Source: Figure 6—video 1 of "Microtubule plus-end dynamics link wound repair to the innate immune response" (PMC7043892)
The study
The authors wound the epidermis of living young adult C. elegans with a short 405 nm laser pulse, film what happens inside the cell, and ask how wound repair and the innate immune response are related. Most of the skin is one large multinucleate cell, hyp7, with a lateral region and thinner dorsal and ventral regions over the muscles.

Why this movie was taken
SNF-12 is an SLC6-family protein needed for the epidermal immune response, and earlier work placed it at the apical surface of hyp7. This movie records its behaviour in the adult epidermis; no wound is mentioned in the caption. The strain carries an integrated col-12p::SNF-12::GFP transgene, shown in greyscale: brighter means more SNF-12::GFP. No RNAi treatment is mentioned. Worms were immobilised with 0.01% levamisole. Single panel; the printed clock is min:s and runs from 00:00 to 01:19 over 242 frames, about 0.33 s apart. No scale is given.

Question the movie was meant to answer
How is SNF-12 distributed in the adult epidermis, and does it move, and if so how?

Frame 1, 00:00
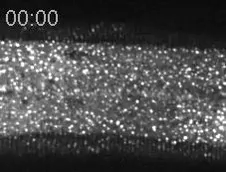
Hyp7 is a thin syncytial skin cell with a cuticle-secreting apical membrane on the outside. Its lateral region holds most of the cytoplasm, nuclei and organelles, while over the body-wall muscles it is squeezed into a very thin sheet crossed by attachment structures. SNF-12 resembles SLC6 transporters, which are multi-pass membrane proteins, so it should sit in a membrane, either at the surface or on vesicles. In other work it acts with the STAT-like protein STA-2 to switch on antimicrobial peptide genes after infection or injury. With no wound mentioned, the movie probes its resting behaviour: whether it stays put, diffuses or is transported.

At this moment SNF-12::GFP is concentrated in hundreds of separate, roughly round puncta packed throughout the lateral epidermis, over a weaker diffuse signal. That pattern suggests vesicles or small membrane domains more than a uniform surface coat, though one frame cannot separate the two. The dark gaps are probably organelles or nuclei excluding the protein. Signal drops abruptly at the lateral borders; beyond them, the thin flanking regions hold fewer, dimmer puncta, some in fine transverse rows, perhaps reflecting circumferential cytoskeleton or attachments. Thinness and focus may also contribute to this drop. Whether any puncta move cannot yet be judged.

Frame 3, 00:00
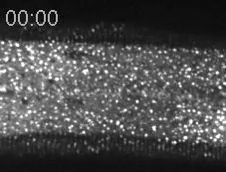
The SNF-12 compartments in hyp7 are essentially holding position. Over roughly two-thirds of a second, the bright puncta of the lateral epidermis keep the same places and the same neighbours, and so do the sparser puncta in the thin flanking regions. Fast motor-driven transport, typically about a micrometre per second in other cells, would probably have carried a vesicle around its own apparent width or more in this time, so most bright puncta are not on sustained fast runs. They may be tethered to cortical cytoskeleton or docked near the apical membrane, or may be membrane domains; slow or intermittent movement would not yet show.

Some of the faintest puncta between them change in intensity, but no more than frame-to-frame noise or slight focus changes could explain. The dark, SNF-12-poor gaps also stay put, so the animal itself is still and any later displacement of single puncta can be attributed to movement within the epidermis.

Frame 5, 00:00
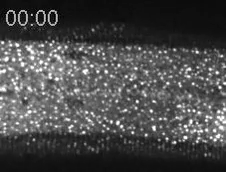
The SNF-12 compartments of hyp7 remain in place, with no net transport over this further fraction of a second. Bright puncta across the lateral epidermis keep their positions, spacing and brightness, including tight pairs and the punctum beside a small SNF-12-poor gap. None can be seen fusing, splitting or leaving.

The persistence of these close arrangements also argues against free diffusion. Small vesicles loose in cytoplasm would be expected to jitter independently and blur their spacing, so many puncta are probably confined, by tethering or by belonging to a fixed membrane domain. With no scale, small jitter cannot be excluded.

The weaker signal between bright puncta does vary, and a few dim spots fade or sharpen. This could be small, mobile SNF-12 carriers or vesicles shifting in depth, but noise remains a sufficient explanation, and none can be followed along a path. Slow drift or occasional runs need a longer interval to show.

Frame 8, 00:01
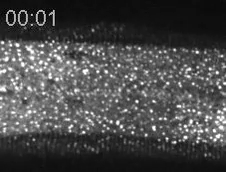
The SNF-12 compartments of hyp7 still hold their positions. Over another second or so, the same bright puncta, clusters and SNF-12-poor gaps can be matched one for one, with no run, fusion or loss among them. The typical bright punctum shifts by only a few hundredths of its own width. The bright pool has now stayed put for more than a second, which strengthens the case for tethering or stable membrane domains. Very slow drift, or runs by a small minority, remain possible.

The dimmer, finer puncta along the middle of the lateral epidermis are no less constant than the rest: their signal fluctuates to about the same degree as elsewhere in the lateral epidermis, and no individual spot travels. This gives no evidence for a separate mobile pool of small carriers there. Their fine, roughly lengthwise alignment might mark the seam, the narrow epidermal syncytium that runs along each side within hyp7, but no marker here confirms that boundary.

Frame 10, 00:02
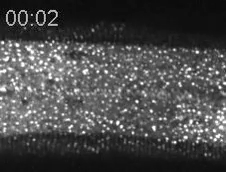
The SNF-12 compartments of hyp7 did not visibly rearrange over this further fraction of a second. The bright puncta, the tight clusters and the SNF-12-poor gaps of the lateral epidermis can again be matched one for one, and none makes a run, fuses or disappears. The few puncta over the muscles also stay put, so the stability is shared by the thick and thin parts of the syncytium, although their cytoplasm and cytoskeleton differ. That fits anchoring at or near the cell cortex, but membrane domains and docked vesicles still look alike here.

The dim material between the bright puncta again changes slightly in texture without any spot tracing a path, so a mobile minor pool remains unproven. About two seconds of stillness rules out widespread fast transport, but not slow drift or rare runs, which the rest of the recording could reveal.

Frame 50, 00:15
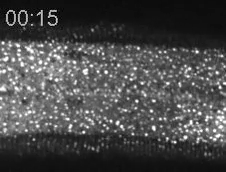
SNF-12 compartments in hyp7 stay confined over this longer interval, and only a small minority shift. After about 13 seconds, the typical bright punctum has moved about an eighth of its own width, and of those that can still be matched only about 2% have gone more than half a width. The file of puncta near one lateral border keeps the spacing it had at the start, so it is a fixed arrangement.

The visible changes are small and local. In the thick lateral cytoplasm, a small chain of puncta loosens within about two seconds near the end of the interval. Farther along, a stacked pair beside a SNF-12-poor gap tilts and its upper member dims, while the gap itself loses some of its darkness. Because landmarks nearby stayed put, this is rearrangement within the syncytium, not the animal moving.

These are displacements of about one punctum width or less, not runs. Brief motor-driven steps separated by docking, slow cortical drift, or puncta shifting in depth could each explain them. The one-for-one stability seen over the first seconds therefore holds for most compartments, but not for every one.

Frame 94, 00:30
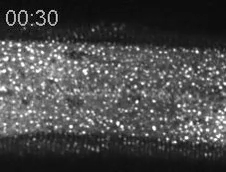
SNF-12 compartments in hyp7 stay mostly anchored over these 15 seconds, with only small local rearrangements. The largest puncta, many clusters and the puncta over the muscles keep their places, and the file of puncta near the lateral border survives intact. That file is therefore a lasting arrangement, not a convoy caught in passing, and its members may share a cortical or cytoskeletal support, though no cytoskeletal marker is present to test this.

Farther into the lateral cytoplasm, the SNF-12-poor gap bordered by a pair of puncta has narrowed to a slit, with less than half its earlier area. Near the opposite border, a bent chain of puncta straightens between about 00:20 and 00:22, and an elongated cluster has become compact by 00:30. Short, intermittent steps or slow cytoplasmic remodelling could produce these changes, as could slight shifts in depth. There is no common direction and no traceable run, so a stable majority with a few slowly or intermittently shifting members still fits. Motor transport remains unproven.

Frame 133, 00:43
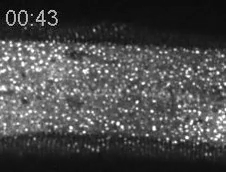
Hyp7 keeps its SNF-12 compartments anchored as a pattern, but some clusters reorganise internally without leaving their site. The clearest case is the brightest cluster in the lateral cytoplasm: at about 00:31 it is elongated, its lobes then shift against one another, and by 00:36 it is rounder. Its centre moves by only about a fifth of a punctum width, so its members probably change position around a shared anchor, or one of them moves in depth. Over the interval, the file near the lateral border and most puncta over the muscles keep their relative positions. A very small common shift of these landmarks reflects the animal moving, not transport.

A few puncta beside the file have drawn into a tighter group between about 00:34 and 00:38. A curved cluster elsewhere in the lateral cytoplasm, present from the start, is still a small arc. It could be neighbours gathered around an unlabelled organelle, or domains on its membrane, but this marker cannot tell. One SNF-12-poor gap in the dense cluster near the opposite border has darkened, while the slit noted earlier looks fainter, so these spaces are probably being remodelled too, or shifting in depth.

No long run can be traced. Short movements within a confined population still fit best; their mechanism remains unresolved.

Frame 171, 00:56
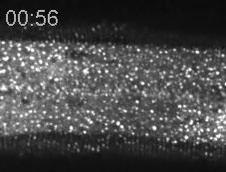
Hyp7 keeps its SNF-12 compartments largely anchored: over these 13 seconds almost no bright punctum moves more than half its own width. The largest puncta, the file near the lateral border and most puncta over the muscles stay in place. The SNF-12-poor gap in the thick lateral cytoplasm, with puncta curving along one side, is as large and as dark as it was at the start of the recording. A lasting, unlabelled organelle excluding SNF-12 and holding puncta at its edge would explain it, though no marker tests this.

The visible change is local. Close to that gap, a row of fine puncta becomes a closely beaded line by about 00:49, as the dim spaces between beads fill in, and it then stays that way. The beaded line might follow a cytoskeletal track, or be a thin tubule seen imperfectly, but no punctum is seen running along it. Near the opposite lateral border, two neighbouring puncta that had drawn together separate again by 00:56 without leaving the spot. The arc noted earlier is little changed. Slow or intermittent movement still fits better than sustained transport.

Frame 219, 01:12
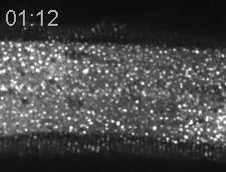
Hyp7 still holds most of its SNF-12 compartments in place, but one SNF-12 structure now moves faster than anything before it. In the mid-lateral cytoplasm, a short rod about two punctum widths long starts to tilt at about 01:04. Within one to two seconds its signal reaches the neighbouring punctum, and the linking segment then swings across by about a punctum width, so that by 01:07 it bends around that neighbour. By 01:12 it has straightened again into a slanting rod. A flexible membrane tubule caught between two anchored sites would do this; a small vesicle passing between neighbours, too close to resolve, is the main alternative. It goes no farther than its immediate surroundings, so this is local remodelling, not long-range transport.

At one lateral border, a bright punctum opens into two dimmer parts between about 01:07 and 01:10 while the total signal there stays the same. It may have divided, but it had already looked elongated earlier, so two overlapping puncta moving apart is at least as likely. Near the opposite border, a SNF-12-poor gap has become darker beside a dense cluster.

The beaded line looks smoother, almost a continuous thread, for only a second or two around 01:12, a change small enough to be flicker. The gap beside it is unchanged. The largest puncta, the file near the lateral border and most puncta over the muscles keep their relative positions, so a largely anchored population remains the best reading.

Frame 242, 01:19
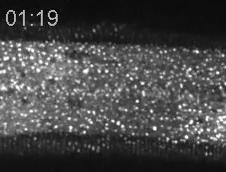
Hyp7 ends the recording with most of its SNF-12 compartments anchored. The largest puncta, the file near the lateral border and most puncta over the muscles hold their positions over these last seven seconds, and the SNF-12-poor gaps persist.

The clearest change is again in the mobile rod. Between about 01:14 and 01:18 it comes apart: SNF-12 gathers into a compact bright body at the end where the rod began, while a dimmer remnant stays by the neighbouring punctum. A tubule retracting or breaking would look like this, and so would two small vesicles separating. The closely beaded row nearby keeps the appearance it had before its brief smoothing, and no bead runs along it.

Over 79 seconds, about four in five of the bright puncta present at the start can still be matched at the end, and these have typically moved about a quarter of their own width, with no common direction. Their wandering also grows more slowly with time than free diffusion would allow, which is what confinement predicts. SNF-12 therefore behaves as a confined punctate pool with rare, short local movements. Docking near the apical cortex could keep it positioned to respond locally to damage, but that is a guess: this movie shows neither its depth nor its anchor, and very dim fast carriers could have been missed.

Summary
Hyp7 holds SNF-12::GFP in hundreds of small puncta over a weaker diffuse signal. They are dense in its thick lateral region and sparse and dim over the muscles, where the epidermis is extremely thin and largely devoid of cytoplasmic content (PMC10010689). They are probably vesicles or small membrane domains, as expected for an SLC6-family membrane protein. From 00:00 to 00:02, bright puncta can be matched one for one. Over 79 s, about four in five bright puncta can still be matched, with a typical shift of about a quarter of their own width and no common direction. Their wandering grows more slowly than free diffusion, which suggests confinement. Exceptions are local: the brightest cluster changes shape from 00:31 to 00:36, a row of fine puncta closes into a beaded line by 00:49, and a short rod swings between two neighbouring sites from 01:04, then comes apart by 01:18. SNF-12 thus behaves as a confined, nearly static pool with a few short local movements. Tethering near the apical cortex is a plausible explanation, but it was not shown.

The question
The movie answers this largely. Distribution is clear in every frame: SNF-12 is punctate, not a uniform coat, and concentrated in lateral hyp7. It does not establish apical depth or vesicle identity. Most of it does not travel: puncta stay put from frame to frame throughout, and no directed run appears. The same study's RAB-11 movie of unwounded epidermis shows many short directed runs, and its RAB-5 movie shows larger wandering, so transport of that kind would be visible here for all but very dim carriers. The movement that does occur is reshuffling over about a punctum width. In the study's movie of a wounded worm, SNF-12 signal gathers around the wound, so the stillness here describes the resting state. The mechanism that holds it in place remains unknown.

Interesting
1. *Short linear SNF-12 structures.* A few appear among round puncta, and one is the fastest-changing object in the movie: a rod that swings to a neighbouring punctum within one to two seconds at about 01:04 and separates by 01:18. They could be flexible tubules or closely spaced vesicles. Confidence is high that the rod moves, low on identity. Faster super-resolution imaging with a microtubule marker, with and without microtubule disruption, would help separate these.

2. *Transverse rows over the muscles.* Fine rows recur throughout the movie at a regular spacing of about one and a half punctum widths. In other work, hemidesmosomes link the cuticle to the epidermis over the muscles, and cuticle furrows run circumferentially (PMC10010689), so SNF-12 may be positioned by such structures or excluded between them. Confidence is fairly high in the pattern, low in the cause. Co-imaging with hemidesmosome, furrow and microtubule markers would test it.

3. *Persistent SNF-12-poor gaps.* Several keep the same size and darkness throughout, including one lined by puncta beside the beaded row. A few change slowly: one small slit fills in during the first 45 s, and one beside a dense cluster darkens by 01:12. Organelles might exclude SNF-12 or act as docking sites, but depth shifts could contribute. Confidence is high that the gaps are real, low on their identity. Fast z-stacks with nuclear, mitochondrial and lysosomal markers would test it.

